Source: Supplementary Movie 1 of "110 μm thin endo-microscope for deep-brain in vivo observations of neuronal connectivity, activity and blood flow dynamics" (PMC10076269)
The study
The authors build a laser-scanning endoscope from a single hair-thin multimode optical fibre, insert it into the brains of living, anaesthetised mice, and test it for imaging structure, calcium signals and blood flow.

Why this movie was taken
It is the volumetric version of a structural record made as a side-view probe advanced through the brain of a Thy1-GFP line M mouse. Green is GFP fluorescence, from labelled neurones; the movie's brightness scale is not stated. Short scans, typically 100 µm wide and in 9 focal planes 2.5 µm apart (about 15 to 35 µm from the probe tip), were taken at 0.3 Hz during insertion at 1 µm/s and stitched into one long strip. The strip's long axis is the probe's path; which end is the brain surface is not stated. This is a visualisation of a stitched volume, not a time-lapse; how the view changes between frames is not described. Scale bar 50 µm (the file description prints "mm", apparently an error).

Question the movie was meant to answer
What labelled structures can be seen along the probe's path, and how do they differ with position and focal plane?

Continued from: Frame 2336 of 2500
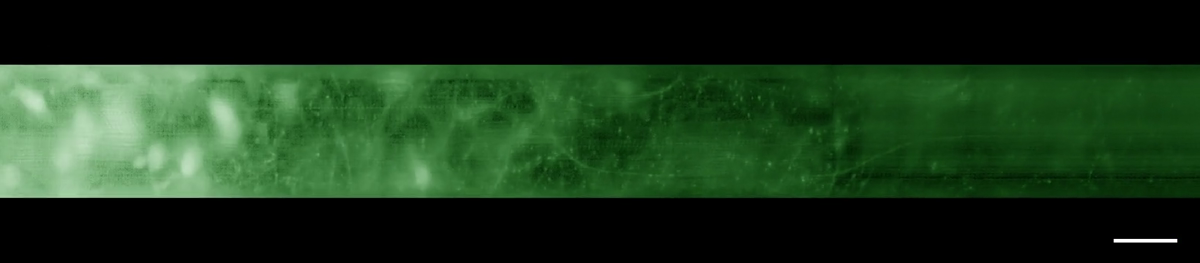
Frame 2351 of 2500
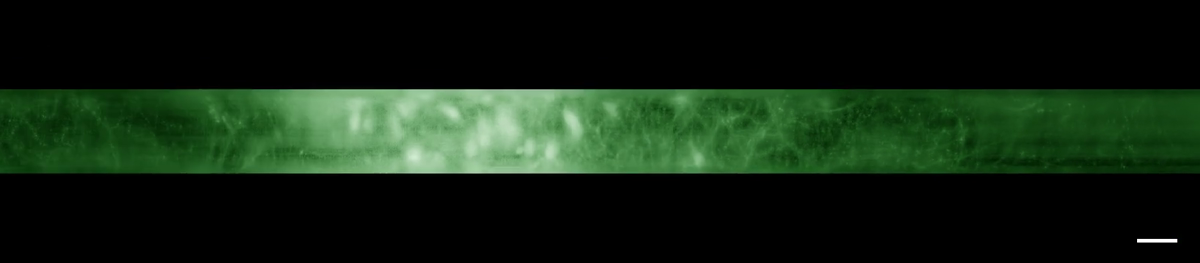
The labelled somata occupy a zone about 300 µm along the track, and its two borders differ. The view widens by roughly 570 µm and passes through focus; the neurones show no change. On the fibre-rich side, GFP drops over roughly 115 µm, but only to an intermediate level that the mesh then holds for about 200 µm. On the other side it ramps down over roughly 180 µm, past the parallel processes, to background. Beside the somata there, over 100 µm of smooth GFP resolves no clear cell bodies even as neighbouring somata sharpen. That glow could be dense neuropil, labelled material outside the imaged depth, or light blurred and scattered from the somata, a known limit of one-photon imaging in dense labelling (PMC10798506). The difference in structures would suit cells with different dendritic territories on each side, but does not identify the region.

At this second border, the bright knots line up along oblique strands leading into the parallel processes, further supporting swellings on them. Beyond lies the punctate neuropil, with spots strung in curved rows. The long passing fibre fades as the mesh sharpens, so they again lie at different depths.

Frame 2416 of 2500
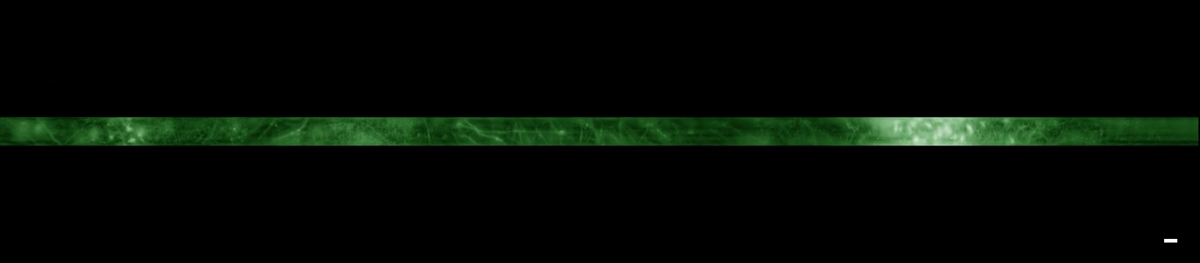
The labelled tissue now reads as separate territories along roughly 4.5 mm of track: a small soma cluster, punctate neuropil, about 1.5 mm of mostly sparse crossing processes, then the packed somata and fading fibre mesh. The neurones show no change; the view widens to nearly the whole strip, fast at first and then slowly, while passing through focus. The two soma territories lie almost 3 mm apart, so the track probably crosses more than one brain region. The packed zone lies about 0.8 to 1.1 mm from the dim end, and the small cluster about 0.5 to 0.6 mm from the other. Either could be deep cortex if its own end is the surface: in line M barrel cortex, most layer 5 cells studied sent apical dendrites about 0.5 mm up to layer 1 (PMC5460143). The other could then be a deeper labelled region such as hippocampus or amygdala (PMC7726261), but orientation and starting depth remain unknown.

In the sparse stretch, the bent process and both departing arms sharpen together, but so do the two arriving strands, so a true fork and two fibres touching remain equally possible. One arm can be followed about 300 µm to the bright body, although smearing along the track could mimic that continuity.

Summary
In this living mouse brain, GFP fills a subset of neurones and reports their shape and position, not their activity. The movie tours a stitched volume, so frame numbers mark position and focus, and no neurone visibly changed. Over roughly 4.5 mm, the probe passed distinct territories. Frames 166–186 show a small soma cluster with one thick process and a beaded meshwork. Frames 491–796 lead through oblique fibres into about 400 µm of punctate neuropil, probably boutons or cut processes. Frames 796–1406 cross sparse tissue with long processes and possible branch points; frame 1711 reaches a second punctate zone and rising GFP. Frames 1811–1871 show a roughly 300 µm zone of labelled cell bodies. Beyond it, frames 2066–2316 show a fibre mesh, a pear-shaped probable soma, a third punctate stretch, then dim tissue with scattered puncta. Frames 2326–2416 widen to the whole strip. Such alternation would let labelled cells receive and send signals across regions, but no synapse or complete connection is shown.

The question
Partly answered. Labelled somata, thick and thin processes, beaded strands and puncta can all be seen, and their regional differences are clear. Frames 1 and 2416 show the overall pattern, frame 166 the small soma cluster, frame 796 the punctate-to-sparse transition, frame 1831 the soma zone, and frame 2161 the third punctate stretch. Focal differences are also clear: the view sweeps through the planes and back about every 62 frames, so relative depth can be read. Frames 166 and 186 show neighbouring somata at different depths, frames 796 and 1101 separate puncta from a crossing fibre, and frames 466 and 491 show a hazy trunk to be a process only about 4 µm wide. However, planes are unlabelled, and strip orientation and brain regions are not given. The two soma territories, almost 3 mm apart, could be deep cortex and a deeper region such as hippocampus or amygdala, where most line M labelled cells lie (PMC7726261), in either order. Axons, dendrites and cell types remain tentative, especially where motion or stitching distorts processes.

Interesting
First, the soma zone has unequal borders (frames 1871, 2351): on one side GFP falls over about 115 µm to a fibre mesh that stays moderately bright, while on the other over 100 µm of smooth GFP ramps down to background. This could reflect polarised dendrites, or light blurred and scattered from the somata. The difference in structure is fairly certain, its cause is not. Histology of the track with layer markers and filled cells could test it.

Second, many processes carry knots (frames 796, 1101, 1406). They could be boutons or beading caused by the probe. I am confident of the knots, not their nature. Synaptophysin labelling, repeat imaging and comparing swelling density with distance from the track would separate these.

Third, a smooth process follows the track and may continue in a faint fibre (frames 2161, 2316), perhaps one axon over 300 µm long. Confidence is low because about 100 µm is unresolved and the probe could drag tissue. Tracing in cleared tissue with an axonal marker, plus imaging during withdrawal, could test this.

